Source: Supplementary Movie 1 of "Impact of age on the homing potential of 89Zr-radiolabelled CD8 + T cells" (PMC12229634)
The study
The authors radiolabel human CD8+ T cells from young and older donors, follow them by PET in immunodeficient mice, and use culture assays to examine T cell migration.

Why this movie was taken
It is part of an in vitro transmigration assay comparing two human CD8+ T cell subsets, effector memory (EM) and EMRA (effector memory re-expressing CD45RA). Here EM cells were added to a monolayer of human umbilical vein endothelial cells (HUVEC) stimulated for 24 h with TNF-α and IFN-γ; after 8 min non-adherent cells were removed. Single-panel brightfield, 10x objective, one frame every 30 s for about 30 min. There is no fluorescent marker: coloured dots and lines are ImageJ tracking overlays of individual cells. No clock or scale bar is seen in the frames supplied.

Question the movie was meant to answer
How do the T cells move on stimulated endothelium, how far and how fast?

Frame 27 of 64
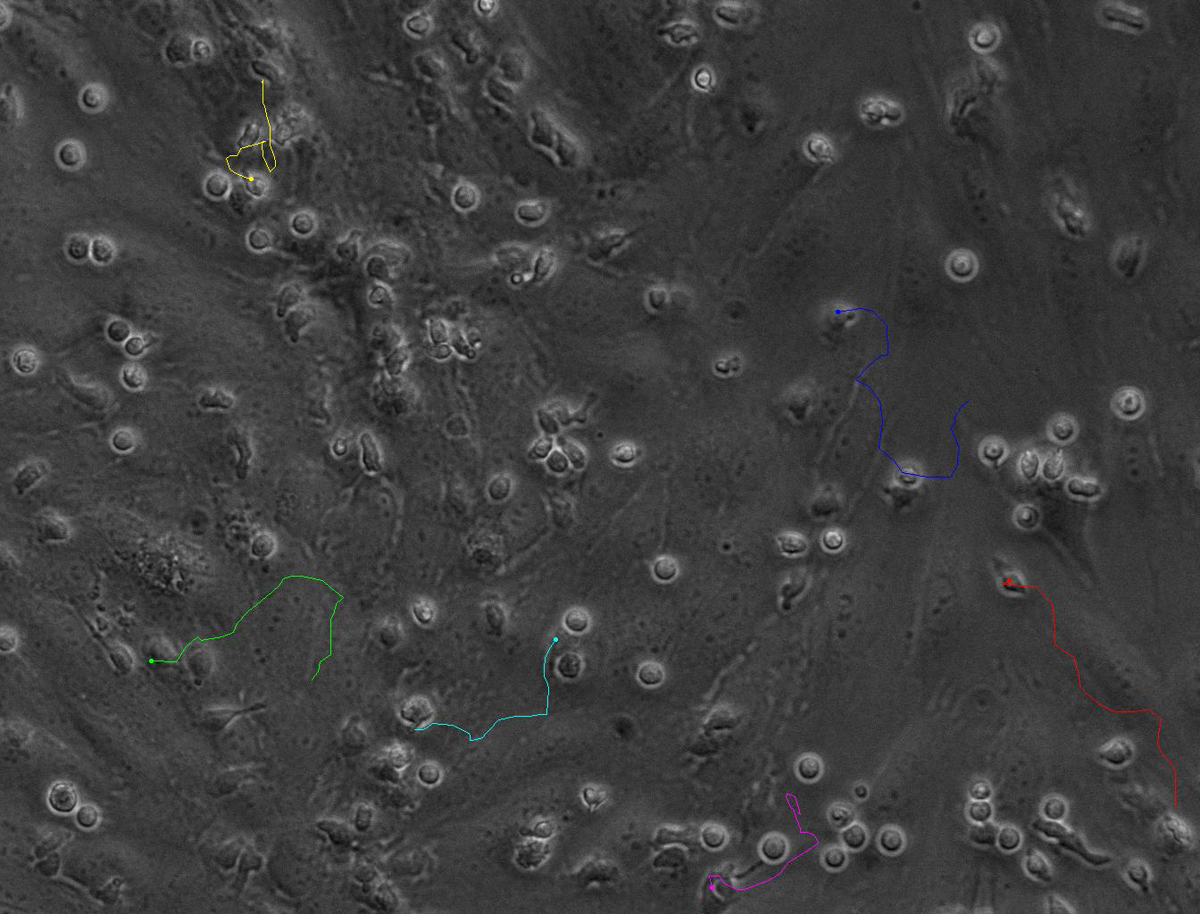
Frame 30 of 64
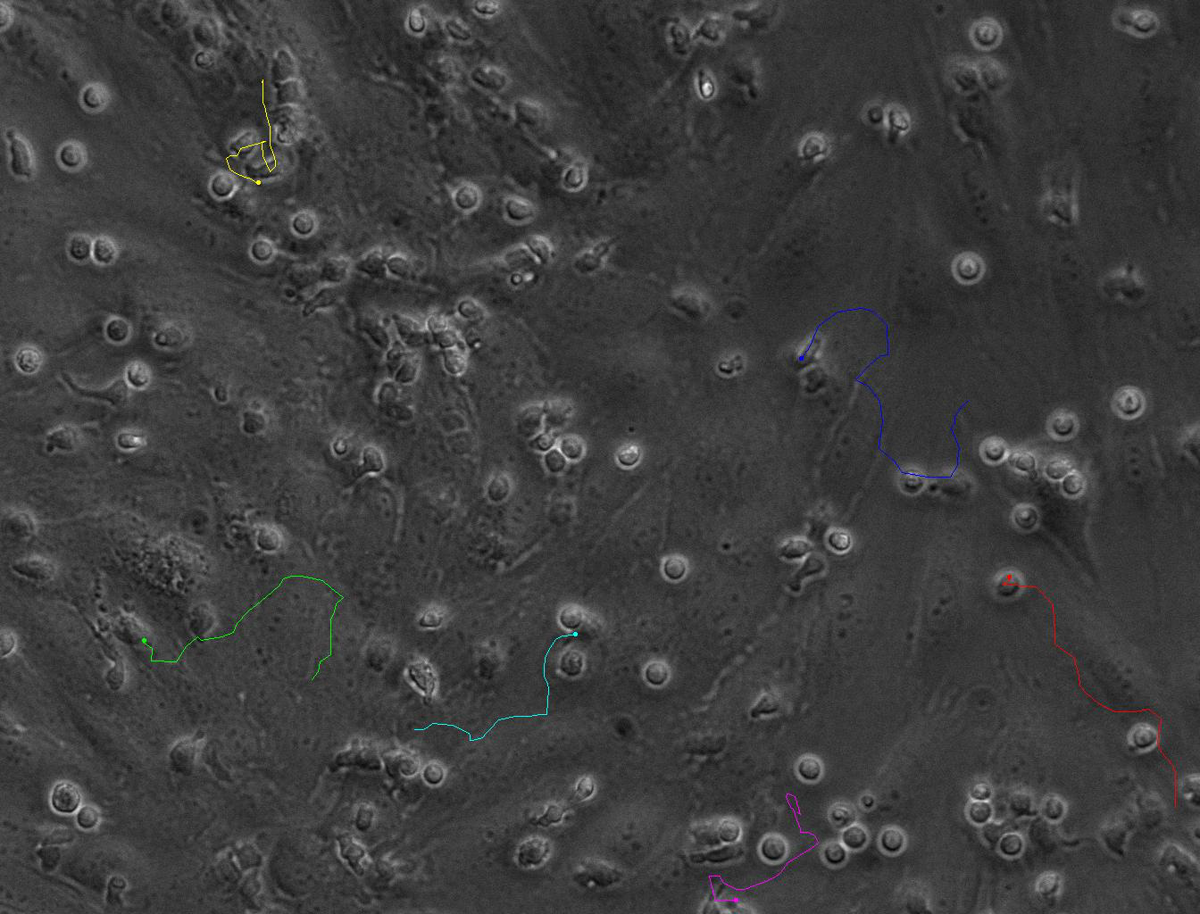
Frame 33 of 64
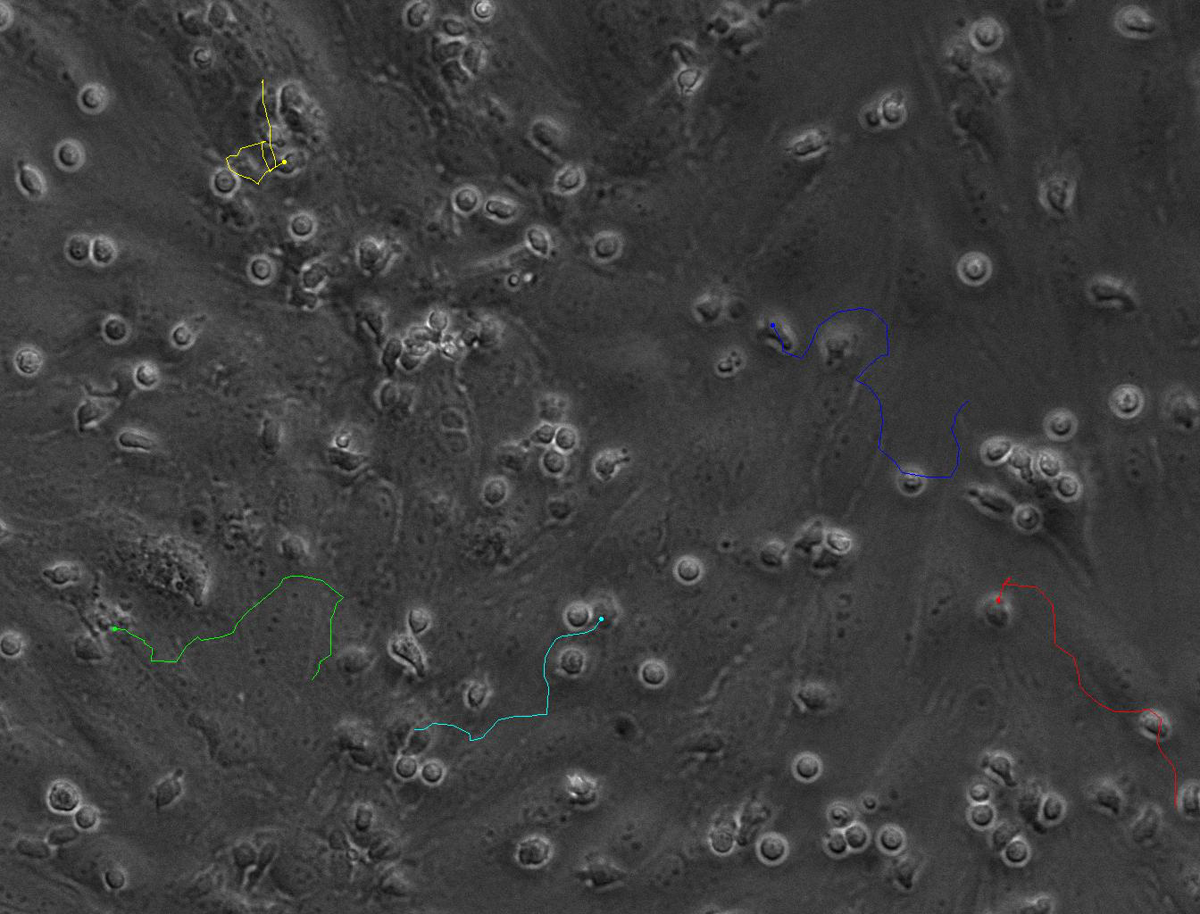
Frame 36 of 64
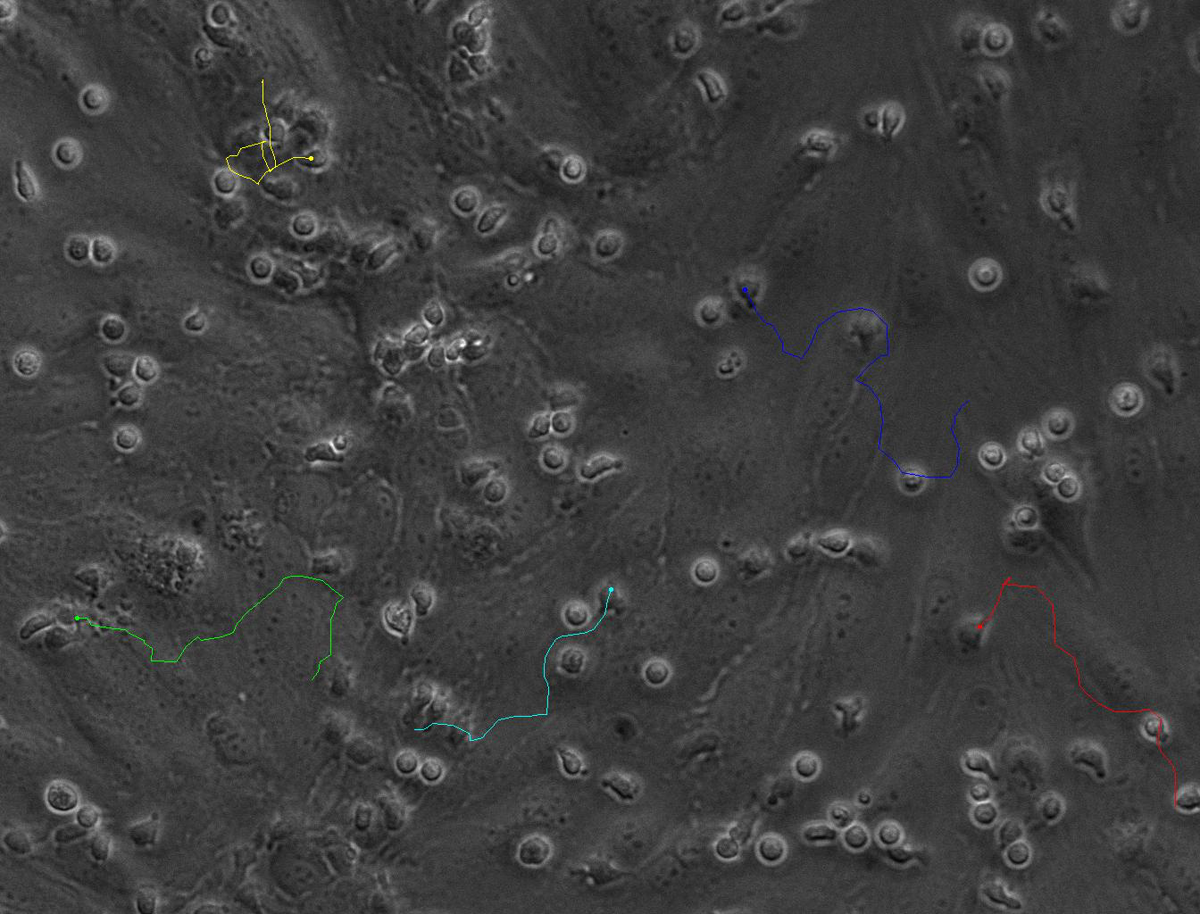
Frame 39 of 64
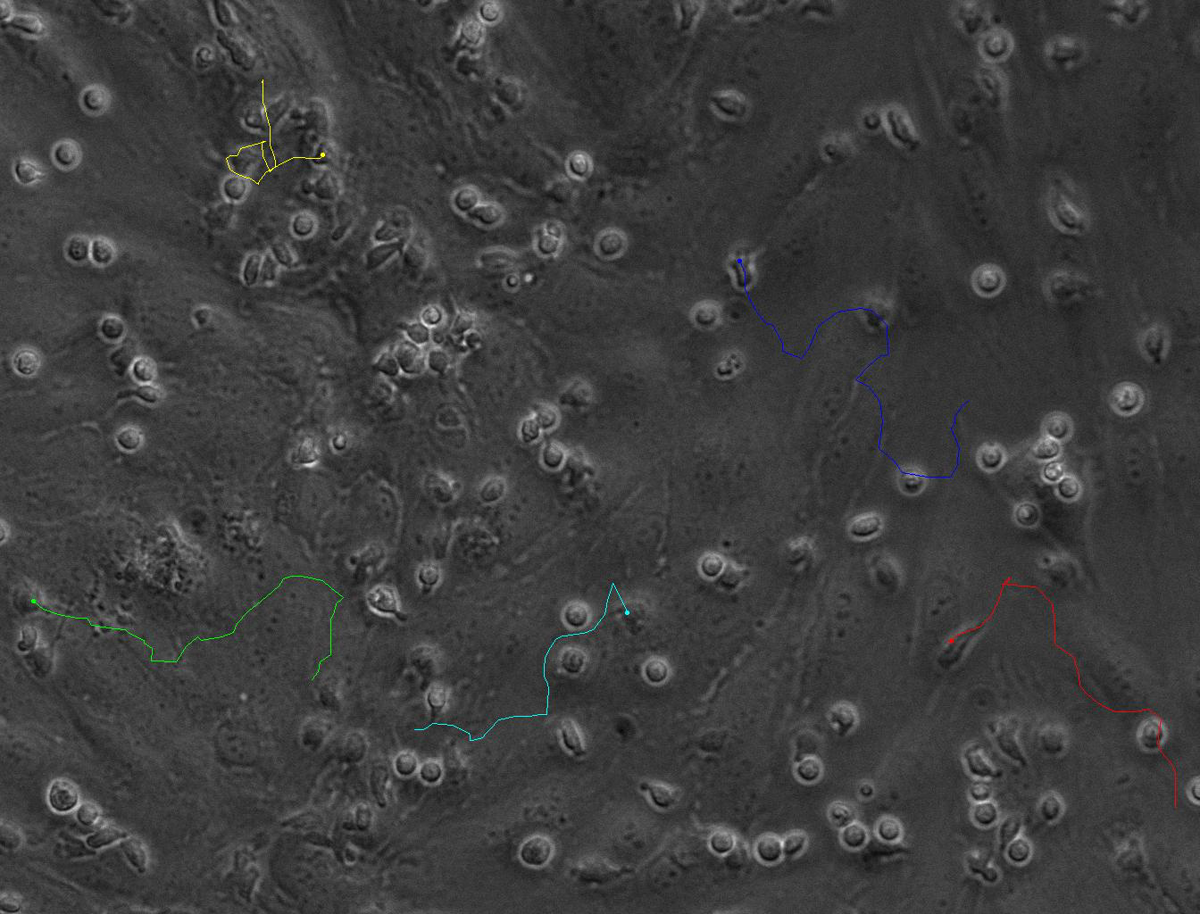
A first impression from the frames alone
A T cell that stays round glides slowly for several diameters. Seen: this cell holds its place for roughly the first 26 frames. It then shifts steadily right and down by about three to four cell diameters by frame 64, and at contact-sheet resolution it shows no clear front or tail. Other round cells, including the one beside the looping track's start and the isolated pair at the left edge, keep their positions, so stage drift does not explain it. The movement is much slower than that of the polarised crawlers. The notes treat round cells as parked or briefly paused, so a sustained slow glide in round form may be a third mode. Inference: it could be weakly adhesive creeping with a small hidden front, passive carriage by a moving endothelial cell, or slow local convection.

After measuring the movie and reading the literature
Two round T cells glide without visible front
Two of 20 round T cells followed in one movie slid several cell widths across blood-vessel cells while still looking like round discs, but the movie cannot tell whether they moved themselves or drifted after losing their grip.

What moves this cell is untested here. The movie has no flow marker, adhesion block or contact imaging, and my one test for a shared current came out against it.

The movement is real. T cells on inflamed endothelium usually rest as bright round cells or polarise and crawl. The flagged cell stays within about 6 px for 26 frames, then travels 117 px right and down by frame 64, about 84 um on an inferred scale. It is an undistorted disc in every frame, without identity swap. Of 20 distinct round cells tracked for 40 frames or more, 2 moved over 70 px. The second, unlisted by the reader, went 195 px right in bouts, but a crawler touched or underlay it for part of the time and its outline is less round, so only the first is a clean case. In the EMRA movie 0 of 34 round cells did so, too little for a subset comparison.

Simple artefacts fail. The frame drifts 3 px or less, endothelium under the first cell 3 px or less, and a round neighbour moves 1 px. The reader's carriage option is therefore wrong. No T cell was near at the start, and the later passing crawler stayed separate.

Two explanations remain. A free speck drifts right beside the cell as it starts, suggesting a current that could carry a cell that has lost its grip. I first took the two cells' sideways synchrony as support (r = 0.38, p = 0.02). It does not hold: non-overlapping windows give p = 0.15-0.63, correlation within the glide is 0.17-0.28, and other, barely moving round cells correlate with either glider as well or better (2 of 14 and 5 of 14). The two also moved in different directions in frames 37-43. Speck tracking elsewhere found little beyond shuffled controls. Active creeping on a small hidden contact fits the abrupt start and independent turning, but no front is visible and 10x could not show one. I put passive drift at 47% and creeping at 42%, which is close to undecided.

The source paper's text passages, Fig 4 and supplementary captions report pooled distance and speed and do not mention round gliders. The nearest paper opened, PMC6527389, describes T cells moving under flow before visible polarity. What is left as new is one clean, sustained glide in round form without described perfusion, plus one less clean case; a third mode of migration is not shown.

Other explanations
1. Active creeping on a small contact hidden under the round body (about 42%). For: abrupt start after 13 min at rest; persistent, turning path not shared by the neighbouring round cell or by B; failure of the shared-current test. Against: no visible front, tail or clear shape change, though 10x could not show a small contact; no direct evidence of force.
2. Pull or push by another T cell (about 7%; more plausible for B, which a crawler touches in frames 37-50). For A: the crawler passes close from about frame 40, but A starts in frame 27 with none near, and a gap stays visible in frames 40-55.
3. Carriage by endothelium (about 2%): texture under A moved at most 3 px against 117 px.
4. Stage drift, identity swap or focus artefact for A (about 2%): checks.

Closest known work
Nearest: PMC6527389 (opened at passages). CD4+ T cells under applied flow began moving upstream on ICAM-1, or downstream on VCAM-1, before obvious morphological polarity. Same: T cell displacement before visible polarity. Differs: CD4+ cells, imposed shear, ligand-coated surfaces for that statement. Left as new: a T cell staying round through a sustained glide (18.5 min for A) in a well with no described perfusion, one clean case and one less clean.
PMC5810271 (opened at passages): crawling on the luminal side is polarised, beneath the endothelium flattened and slower; neither is round.
PMC3878567 (opened at passages): phase-bright lymphocytes scored as above endothelium; supports an apical position for A.
PMC8254729 (opened at passages): integrin or ICAM-1 blockade raises motility of infected dendritic cells on endothelium; different cell, no round glide in the passages read.
PMC2276041 (abstract only): T cell migration begins with polarisation.

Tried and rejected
Shared-current evidence from A-B synchrony: proposed from a check, rejected after a check. Whole-frame drift; endothelial carriage; ellipticity and focus. Strict round-cell detectors missed most cells and nearest-neighbour linking missed B, so counts come from the seeded tracker, de-duplicated. Speck detection was contaminated by crawler edges, one version timed out, and the reduced version was only modestly above shuffled controls. Neighbour contact checked by eye. Tests needed but impossible here: bead flow tracking, interference reflection or TIRF with actin, LFA-1 blockade.

